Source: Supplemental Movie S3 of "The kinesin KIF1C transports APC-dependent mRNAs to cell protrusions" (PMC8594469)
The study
The authors use live imaging of single mRNA molecules in cultured mouse fibroblasts to study how a group of mRNAs, whose position in the cell depends on the APC protein, move through the cytoplasm, and what that movement requires.

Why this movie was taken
It is the untreated "before" recording of a pair; the same cell was filmed again 15 min after adding cytochalasin D, which disrupts actin. A live NIH/3T3 cell, in the early stage of spreading on fibronectin, expresses a reporter mRNA (beta-globin coding sequence, 24 MS2 binding sites, mouse Net1 3'UTR) and MCP-GFP, which binds those sites, so green spots are reporter mRNAs. Left panel: raw signal. Right panel: same signal with accumulated tracks of individual spots overlaid; only tracks longer than 2.5 s are shown, and warmer colours mean straighter (more linear) tracks. Spinning disk confocal, about 6.67 frames per second for about 1 min; printed clock 0 to 55 s. Scale bar 5 µm.

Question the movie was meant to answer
How do individual reporter mRNAs move, and where in the cell, before any drug is added?

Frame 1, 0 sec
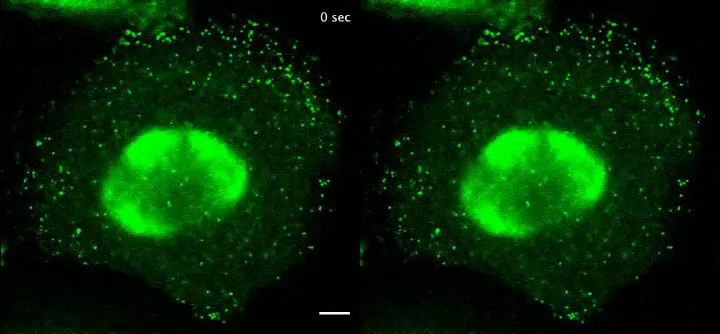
This fibroblast, spreading on fibronectin, is sorting a reporter mRNA toward its edges. Each transcript carries the Net1 3'UTR, which acts as its address label, and 24 MS2 hairpins that gather enough MCP-GFP to make a single molecule visible as a spot. In other work, APC-dependent mRNAs such as Net1 reach protrusions along microtubules, carried by the kinesin KIF1C; most remain single molecules, and clusters form mainly at the tips of retracting protrusions (PMC12002053, PMC6639073). Actin could contribute by holding the RNA there, by shaping the cytoplasm it diffuses through, or by carrying it with cortical flow. This untreated minute sets the baseline against which actin disruption will be judged.

The reporter is already polarised outward: spots crowd a band just inside the broad rounded margin and gather at the tip of the tapered protrusion, and they are roughly three times denser 12 µm or more from the nucleus than within 3 µm of it. Brighter or touching peripheral spots may be several mRNAs together. The strong nuclear signal is probably mostly unbound MCP-GFP, usually given a nuclear localisation signal to keep the cytoplasm dark. Spots overlying the nucleus could be transcripts inside it or mRNAs in cytoplasm above or beneath it. Motion cannot be judged from this first instant.

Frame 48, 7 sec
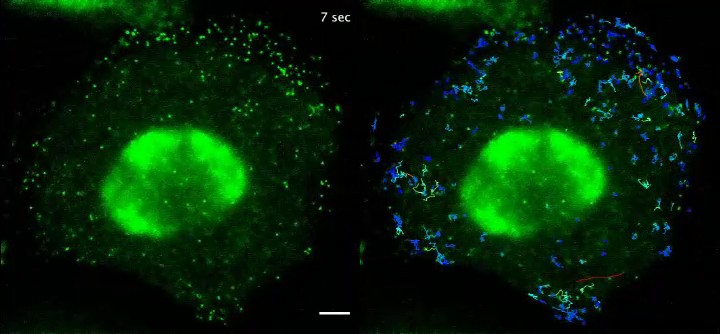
Most reporter mRNAs at the edge jiggle in place, while a very few travel. Tracks along the rounded margin and at the protrusion tip are mostly compact tangles of low linearity, consistent with molecules caged or loosely held there, perhaps by cortical actin or by large RNA-protein clusters. Slightly farther in, including beside the nucleus, some mRNAs wander more loosely, probably by hindered diffusion.

The clear exception starts at about 4 s above the protrusion's base: one mRNA runs almost straight for roughly 8 µm toward the nearby flank, at about 2.6 µm/s, and is still moving at 7 s. That speed and persistence suggest a motor on a microtubule, possibly a kinesin, and are far too fast for actin retrograde flow; neither filament is labelled. A shorter run occurs near the rounded margin: one mRNA sits still for about 2 s, then covers some 3 µm parallel to the edge between 2.5 and 3.6 s and stops beside a brighter peripheral spot. Stop-and-go motion of this kind fits a motor that engages and lets go.

Tracks are drawn from the first second, so they were evidently selected by their eventual duration. This filter favours slow molecules that stay in focus.

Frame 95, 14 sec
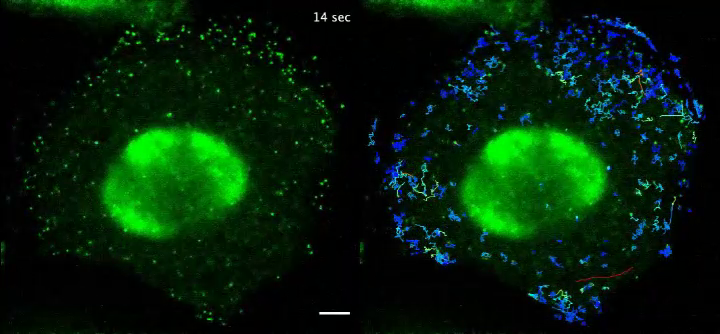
A long-distance runner now reaches the cell edge, and a second leg of transport starts where it arrives. The mRNA above the protrusion's base keeps going after its drawn track ends near 8 s, and by about 10.5 s it has covered some 16 µm at about 2.6 µm/s, ending at an mRNA already sitting on the flank. Within half a second one mRNA leaves this spot and runs about 4 µm along the flank, away from the protrusion, at roughly 3 µm/s, then pauses and advances in short steps. The two spots merged, so which of them left cannot be told. Either way, directed motion follows the edge as well as leading to it.

Near the rounded margin, another mRNA moves about 4 µm outward at roughly 2 µm/s around 11 s. Its track then turns at a right angle, but several mRNAs crowd that point, so the turn may join two molecules.

Tangles along the rounded margin have stretched parallel to the edge while scoring as poorly linear, and individual mRNAs there do slide back and forth along it. They are confined to a thin peripheral layer, not fixed in place. Confinement by cortical actin remains a guess.

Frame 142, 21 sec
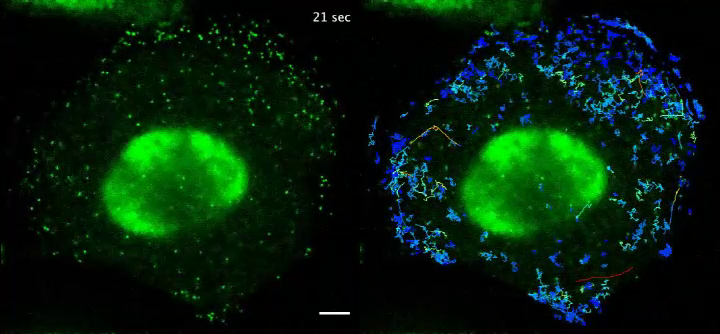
Long-range runs now link the nuclear region to the edge. Just before 14 s, one reporter mRNA leaves the cytoplasm beside the nucleus and covers nearly 5 µm by 16 s, roughly 2 µm/s. It then lingers for 2–3 s with only small excursions, turns by about 70°, and from about 19 s sets off again toward the edge, still moving at 21 s. One molecule can be followed through the pause, so this is probably a real change of direction, such as a motor switching filaments where they cross. Both legs lead outward, as plus-end transport on microtubules would. On the rounded-margin side another mRNA travels about 4 µm outward between 16 and 18 s and stops at an mRNA already in the peripheral band.

From about 12.5 to 17.5 s a third mRNA, given no drawn track, glides some 10 µm at about 2 µm/s from just outside the nuclear rim across the side of the nucleus. Such fast, smooth motion is not expected of a transcript in the nucleoplasm, so it probably lies in cytoplasm above or below. At least some spots overlying the nucleus are therefore cytoplasmic cargo, and not every run heads outward.

A shorter path of about 3 µm appears at the nuclear rim facing the protrusion, while most new peripheral tracks remain compact.

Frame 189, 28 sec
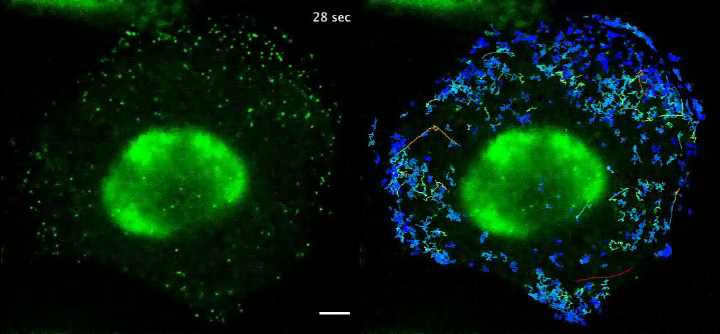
Directed transport continues, now both outward and along the edge. The two-legged runner keeps going until about 22 s and reaches the peripheral mRNAs after nearly 12 µm in all. Between 21 and 24 s another mRNA, at rest just inside the rounded margin, sets off along a smooth curve parallel to the edge and covers about 7 µm at 2.3 µm/s before stopping. Its track scores as only moderately linear because the path bends, as a motor's would on a curved microtubule. Beside the nucleus, on the flank away from the two-legged run, an mRNA waits, then moves about 5 µm outward between 23.4 and 26 s. From about 26 s a further one heads outward between the nucleus and the rounded margin at about 2 µm/s and is still moving at 28 s. Steady speeds and sharp starts and stops argue against chance diffusion.

Most tracked mRNAs still wander locally, and the accumulating tracks make a mobility gradient clear. mRNAs in the outermost 3 µm spread about three to four times less in a second (mean squared displacement) than those 3–10 µm inside. Near the edge, brighter spots move no less than dim ones, which gives no support to larger clusters as the cause; denser actin or the thin geometry remain possible. Sparse tracks around the nucleus partly reflect fewer mRNAs.

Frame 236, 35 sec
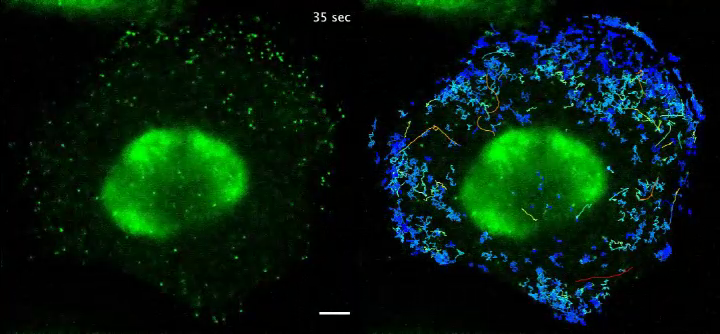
Several mRNAs travel at once in this interval, the longest along a winding path. At about 29 s one reporter mRNA leaves the nuclear rim on the rounded-margin side and snakes outward for roughly 13–15 µm, reaching the inner part of the peripheral band by 35 s. Its drawn track breaks once, but the molecule can be followed across the gap at a steady 2 µm/s, so this is most probably one cargo. Smooth curvature at constant speed suggests a motor on a bent microtubule, and a low linearity score need not rule out transport.

On the flank beside the nucleus, one mRNA moves about 5 µm toward the peripheral band between 30.3 and 32.8 s and then parks there. From 32.3 s another runs about 6 µm along the same flank, still near 2 µm/s when last seen at 35 s. On the opposite flank a third moves about 5 µm outward between 33.3 and 35.4 s. The run that began at 26 s ends by 29.5 s.

Over the nucleus, one mRNA wanders, then steps about 1.5 µm between 31 and 32 s, compatible with cytoplasm above or below it. Most peripheral mRNAs still wander locally.

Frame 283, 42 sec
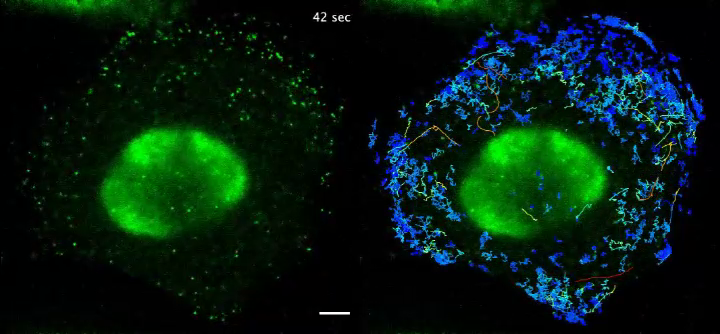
Reporter mRNAs keep making directed runs, several of them along the cell edge. Just inside the flank beside the nucleus, one moves about 4 µm parallel to the margin, away from the protrusion, between 35.4 and 37 s, and then parks. It starts within about 1 µm and half a second of where the previous flank run was last seen, so it is probably the same mRNA, now moved about 11 µm in all. At about 2 µm/s, this is far too fast for cortical flow.

Near the end of the winding run, another mRNA travels about 5.5 µm outward between 37 and 40 s and stops in the peripheral band. From 38 to 41 s one follows the curved route just inside the rounded margin already used at 21–24 s, in the same direction, for about 4.5 µm. Two cargoes on one path suggest a shared microtubule or small bundle. Along the protrusion's flank an mRNA rests for about 3 s, then advances some 3–4 µm toward the tip by about 40 s.

Transport therefore both delivers mRNAs and redistributes them within the edge region. The crowded peripheral band looks unchanged, and most tracks added to it remain compact. A compact tangle also sits just off the nuclear rim, so confined movement is not unique to the thin edge.

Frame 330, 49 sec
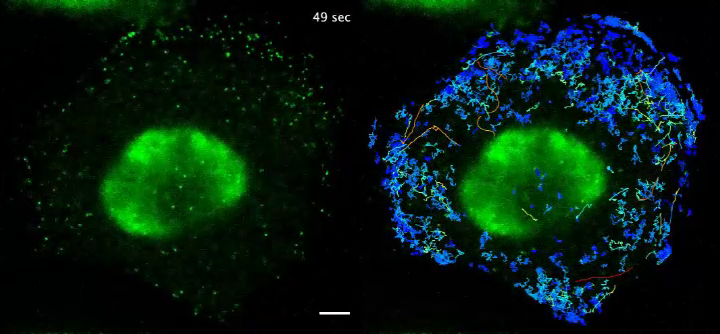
Edge-parallel transport continues, and one cargo now reverses. On the flank where the two-legged run ended, one reporter mRNA sets off at about 43.6 s close to that endpoint and covers roughly 7 µm along the cell edge toward the rounded margin by 46 s, nearly 3 µm/s, before stopping. Its path lies beside a shorter track left at 31–35 s by an mRNA moving the same way, so mRNAs may be reusing one microtubule or a small bundle there. With microtubules unlabelled, that remains a guess.

On the opposite flank, an mRNA without a drawn track runs about 6.5 µm toward the protrusion between 42.5 and 45 s, opposite to the earlier traffic there, then turns back for about 2 µm. A reversal could mean opposing motors on one cargo or a switch between oppositely oriented microtubules. Nearby, another covers about 6 µm along the flank toward the rounded margin by 47.5 s. Close to the rounded margin a path of about 4 µm builds up in outward steps separated by a pause of about 3 s, more like intermittent transport than chance diffusion.

Elsewhere the balance is unchanged: peripheral mRNAs add mostly compact traces, and the protrusion gains no obvious long run. Spots overlying the nucleus add a few small, compact traces.

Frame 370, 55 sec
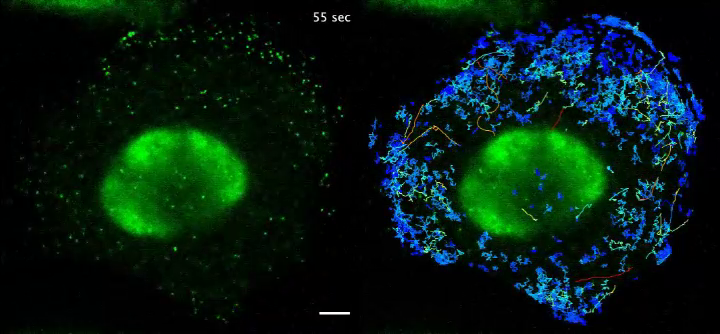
Transport is still under way as the recording ends, in more than one part of the cell. From about 51.5 s, one reporter mRNA moves nearly straight outward from the nuclear rim facing the rounded margin, covering about 4 µm by 55 s at 1.3–1.5 µm/s, slower than most runs. Starting at the rim does not show nuclear export, since the mRNA could have come from cytoplasm above or below the nucleus. A roughly parallel path of about 3 µm, slightly farther out, is also travelled outward between 52.6 and 54 s. Both fit motors on similarly oriented microtubules.

The longest run of this interval has no drawn track: on the protrusion side of the nucleus, a faint mRNA covers about 10 µm from 48.5 to 52.5 s, at about 2.5 µm/s, toward the flank where the two-legged run ended. On the other flank an mRNA advances about 4 µm outward between 50 and 52.5 s and ends at one already near the extreme edge.

The untreated baseline therefore combines a minority of motor-like runs, mostly outward or along the edge, with many locally confined mRNAs, densest at the periphery. Whether actin supports either behaviour needs the cytochalasin D recording.

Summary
This spreading fibroblast keeps its Net1-3'UTR reporter mRNAs concentrated at its periphery, combining fast transport of a few with local wandering of most. At 0 s, the mRNAs already crowd the rounded margin and protrusion tip. Throughout the minute, most tracked molecules leave compact or branching, poorly linear traces.

A minority travel several micrometres at about 2–3 µm/s in every part of the recording. One runs about 16 µm from above the protrusion's base to the flank (4–10.5 s), one moves outward in two legs separated by a pause (14–22 s), and one winds from the nuclear rim to the peripheral band (29–35 s). Others follow the margin (11–12, 21–24, 32–37, 38–41 and 44–46 s), and two leave the nuclear region late (48.5–52.5 and 51.5–55 s). Most end at or near mRNAs already at the edge; one crosses the side of the nucleus (12.5–17.5 s) and one reverses (45 s). In other work, KIF1C carries such mRNAs on microtubules, about 5% of tracks per cell being long and directed (PMC12002053). These runs fit that mechanism, although no filament or motor is labelled. The peripheral enrichment persists with no obvious net redistribution, so it was largely established before recording began.

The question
The movie answers the question partly. Before drug, most tracked reporter mRNAs move locally and non-linearly, most densely in the peripheral band and protrusion (14–55 s frames). A minority make fast, directed runs, mostly outward or along the edge. The 14 s frame shows the first part of the run above the protrusion's base, 28 s the two-legged and curved edge-parallel runs, 42 s the winding path and flank runs, and 55 s the late outward run.

The proportions remain uncertain: the 2.5 s cutoff favours slow, in-focus molecules, tracking misses or breaks some long runs, and curvature lowers linearity. One untreated cell cannot show what drives or confines the mRNAs. In the companion recordings, long runs are still present in this cell after cytochalasin D but vanish from another cell after nocodazole. This favours microtubules over actin as the tracks, from one cell each.

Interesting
1. Some mRNAs run parallel to the margin, and one curved route is used twice in the same direction (21–24 and 38–41 s). Transport may redistribute mRNAs within the periphery as well as deliver them, along shared microtubules. I am confident of paths and directions, less so of their purpose. Imaging labelled microtubules with the mRNA, then depolymerising them or depleting KIF1C, would test this.

2. mRNAs in the outermost 3 µm are about three to four times less mobile than those 3–10 µm inside (clear by 28 s), and near the edge brightness does not predict mobility. Anchoring, crowded cortex or thin geometry are therefore better candidates than cluster size, though crowded tracking could contribute. I am fairly sure of the pattern, unsure of the cause. Measuring diffusion in three dimensions, with a non-localised control mRNA, would help.

3. One mRNA pauses 2–3 s, then turns about 70° (16–19 s), and another reverses (45 s). Followed continuously, these look like real changes of filament or motor. My confidence is moderate. The speed is also a puzzle: purified KIF1C averaged 0.45 µm/s at 25 °C (PMC6584639), slower than these runs, so temperature, activators or another motor may matter. Two-colour imaging of mRNA with motors and microtubules would decide.

